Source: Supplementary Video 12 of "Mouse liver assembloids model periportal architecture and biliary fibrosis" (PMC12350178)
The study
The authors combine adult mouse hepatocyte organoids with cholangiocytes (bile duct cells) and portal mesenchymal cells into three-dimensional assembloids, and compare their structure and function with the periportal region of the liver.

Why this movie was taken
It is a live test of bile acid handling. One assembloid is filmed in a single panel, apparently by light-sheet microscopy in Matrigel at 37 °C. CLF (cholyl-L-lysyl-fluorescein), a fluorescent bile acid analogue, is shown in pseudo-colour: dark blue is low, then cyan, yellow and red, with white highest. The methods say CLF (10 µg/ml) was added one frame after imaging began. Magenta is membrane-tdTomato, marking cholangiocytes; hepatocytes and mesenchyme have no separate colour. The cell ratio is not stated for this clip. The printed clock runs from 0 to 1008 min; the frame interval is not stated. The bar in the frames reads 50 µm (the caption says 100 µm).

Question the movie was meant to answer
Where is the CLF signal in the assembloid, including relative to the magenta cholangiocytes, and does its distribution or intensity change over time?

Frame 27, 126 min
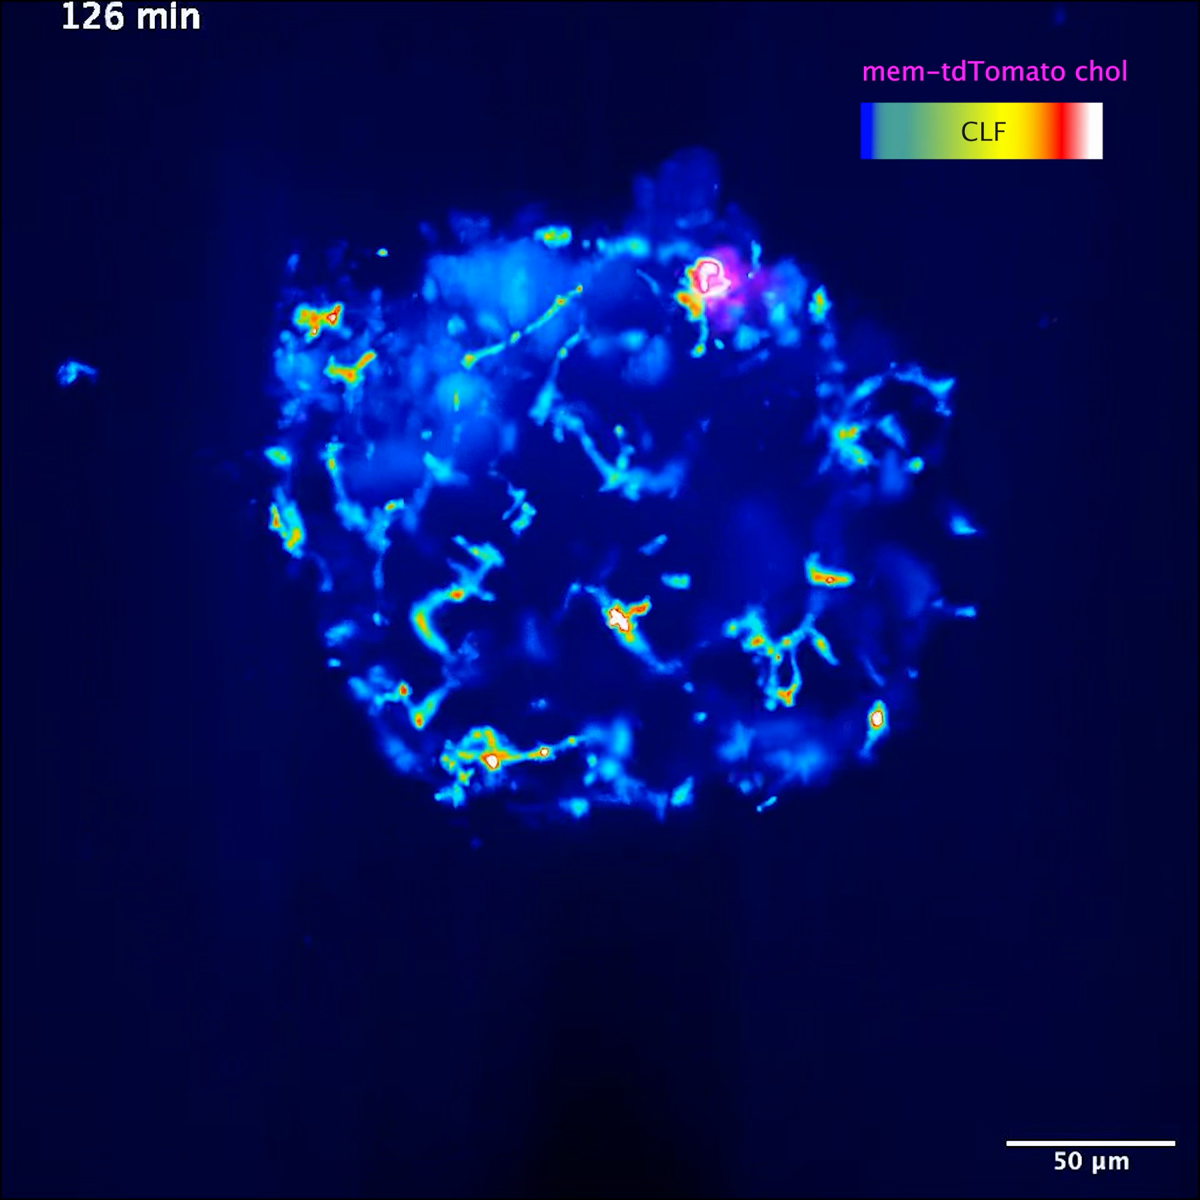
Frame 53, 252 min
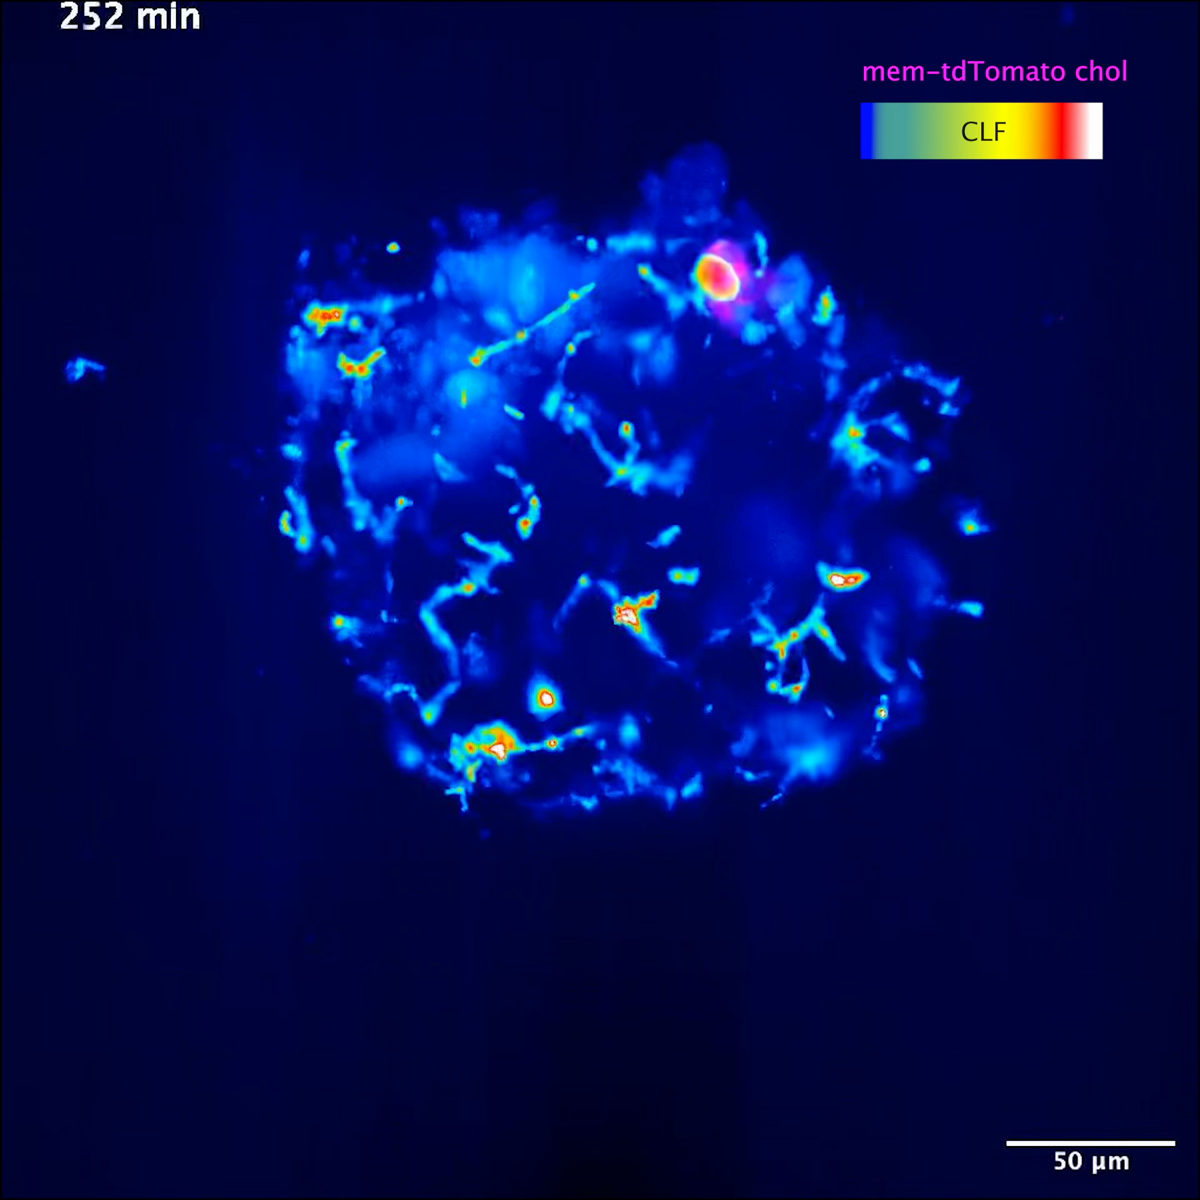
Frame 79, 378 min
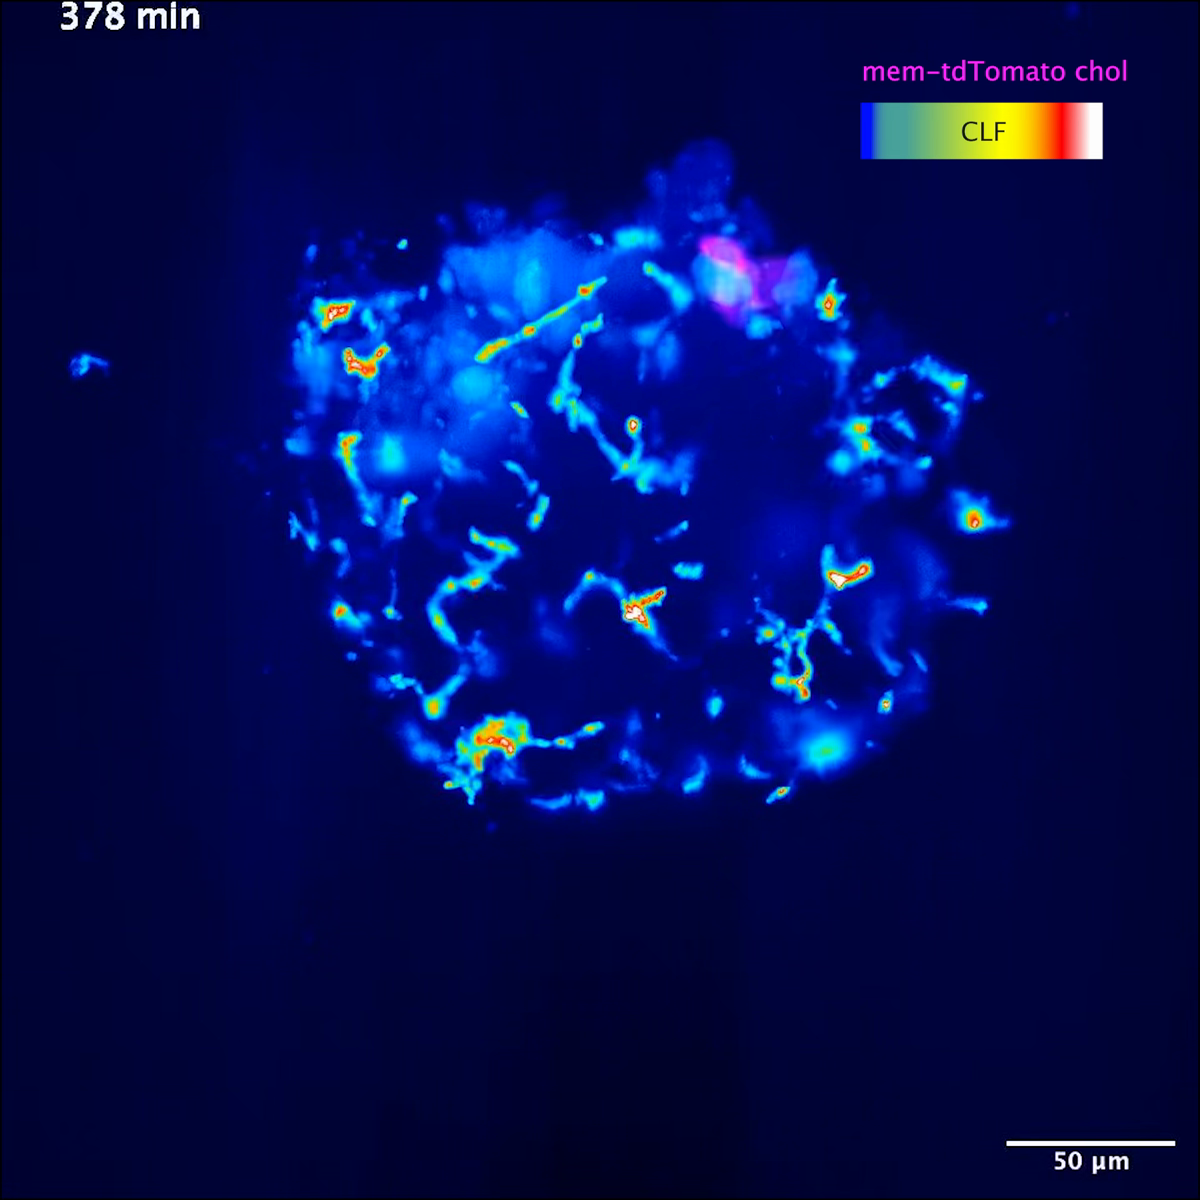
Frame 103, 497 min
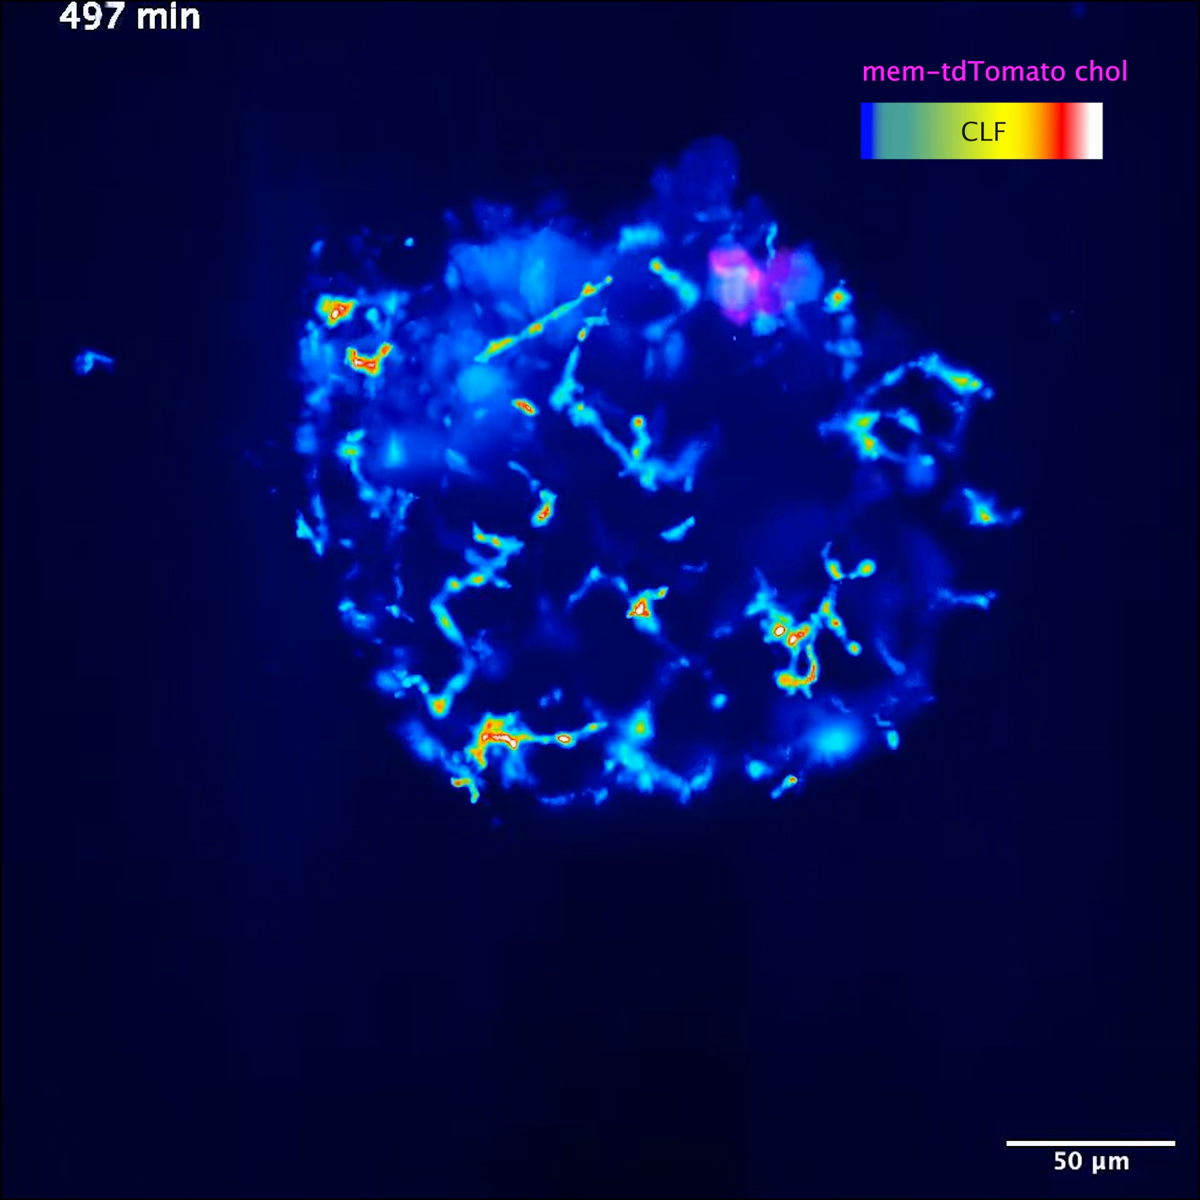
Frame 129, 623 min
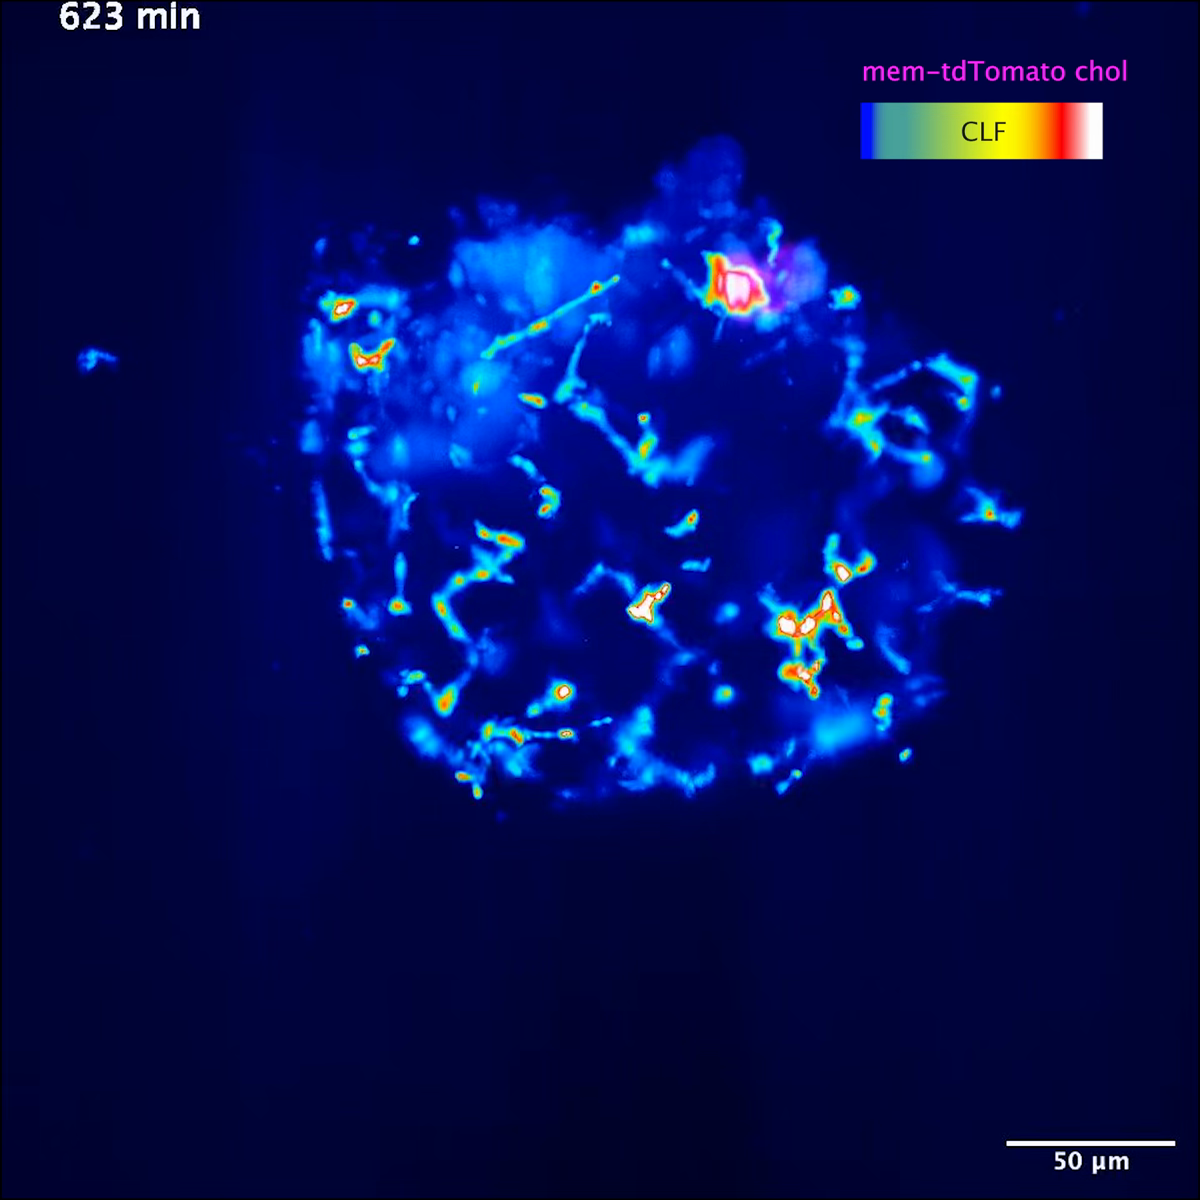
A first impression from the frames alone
The cholangiocyte-associated compartment loads with CLF twice, holds it for hours and empties faster than it declines, leaving a pale body of similar size. Seen: CLF collects beside and over membrane-tdTomato from about 49 min, is saturated by 126-224, is mostly gone by 371-378, reloads from about 504, is near saturation at 581-623, and drops again at 819-833. After both drops a pale body of similar outline stays for a while, so dye is lost before volume. A passive dead-end lumen would be expected to fill and stay full. Inference: a reusable lumen that leaks or opens at a threshold, export across cholangiocytes in the slow phase, or a cell that takes up and releases CLF. The background does not predict reversible loading. Only one cluster is seen, and depth is unresolved.

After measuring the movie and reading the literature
A mini bile duct fills, fades, refills
In one lab-grown piece of mouse liver, one pocket beside the bile duct cells gained and lost a fluorescent bile acid twice in 17 hours; whether dye truly leaves the pocket or the pocket partly moves out of view is not settled.

What cannot be settled comes first: there is no z-stack, no apical marker and no raw intensity, so it is untested whether the pool is a closed lumen, how dye leaves, or whether part of the fading is movement in depth. The data are one pool in one assembloid.

The paper uses this movie to show CLF passing from hepatocyte canaliculi into a bile duct lumen, and its figure stops at the first filling. Over the full 17 h the pool beside the tdTomato cholangiocytes fills at about 40-130 min, stays bright, fades between 343 and 441 min, refills from about 500 min to a maximum at 600-670 min, and fades again by about 889 min. So 2 of 2 fillings were lost. I measured where magenta is weakest, because overlap mimics white and red. Refilling excludes bleaching. The abruptness the first reader saw is partly the display table; the first loss takes about as long as the first filling.

Signal falls before the outline changes: the left flank stays within 2 px while the level drops from 159 to 143 and, in cycle 2, from 141 to 109. Later the pool is too dim for this test. tdTomato then occupies the site, which would fit collapse.

A feeding canaliculus is the best biological clue. A branch from below-left lights strongly with the first filling and weakly with the second, but a third time while the pool fades, so 2 of 3 episodes agree. An upper-left canaliculus is dim while the pool is full in cycle 2 and bright around its second loss.

The depth test was mixed. A haze patch below the pool is unchanged through the first loss, but dims at the second, and the neighbouring magenta cells change pattern in both. They rearranged or moved. I therefore lowered the lumen reading to 55% and raised movement in depth to 25%.

In Video 13 a side branch beside the cholangiocyte nuclei loads, empties for hours and reloads while the tracked sac is stable; the area under the nuclei only fluctuates and ends full. That is partial support.

The paper scores flow as yes or no and shows filling only. Published hepatobiliary organoids fill one way, and hepatocyte canaliculi cycle every 20-30 min. Slow loss and reloading of a cholangiocyte-bordered pool is a new case of that known kind, on very few events.

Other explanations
1. The pool, or the cholangiocyte cluster, tilts or slides out of the imaged depth and back (about 25%, raised). For: magenta pattern next to the pool decorrelates in both losses; haze patch dims at the second loss; pool site shifts between cycles; clip not labelled a projection. Against: haze patch unchanged in the first loss, fixed flank edge early on, smooth drift.

2. One cell takes up and releases CLF (about 12%). For: smooth body, 17-19 µm across if circular and if the printed 50 µm bar is right. Against: contiguous with a canaliculus; cholangiocytes did not take up CLF in PMC8185093; cholangiocyte part dark in Video 14. Not tested directly.

3. Display table, repeats, splice or bleaching alone (under 5%). Explains only apparent abruptness; refilling excludes bleaching. The second loading does begin close to a frame disturbance at about 490-504 min, but continues for more than 80 min.

4. Dilution by fluid secretion. Outline does not grow; could contribute.

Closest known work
Nearest in system: PMC13334853 (opened, passages): time-lapse of CLF passing from canaliculi into ductule-like lumens of human spheroids, rising steadily to 120 min. Same direction; short, one-way.

PMC8185093 (opened, passages): mouse hepatobiliary organoids, CLF in canaliculi at 30 min and in biliary tissue at 6 h. Same transport; two time points.

Nearest in behaviour: PMC4867683 (opened, passages): hepatocyte canaliculi open and close every 20-30 min, which clears bile acids. Same kind of cycling; other compartment, much faster.

PMC12238380 and PMC9930133: search abstracts only, not opened.

Left as new: hours-long loss and reloading of a cholangiocyte-bordered CLF pool, seen in one pool, with a partial parallel in one side branch of a second assembloid.

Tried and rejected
Reading colours linearly (non-monotonic table plus magenta). The pool-centre trace, whose level at time 0 is falsely 0.9. A burst or plume, not found. Coupling to a blinking upper-right canaliculus (r about 0.1) and to a right-hand pool (r 0.15-0.35). Using the right neighbouring cell as a depth control: its mean level is stable (70-83, one excursion to 96), but its image pattern already falls to 0.67 at 357 min, before most of the loss, and its window includes other bright structures, so it is uninformative. Peak-relative outline after 371 and after 812-826 min: not measurable. Claim of several full cycles under the nuclei in Video 13: withdrawn after a check.

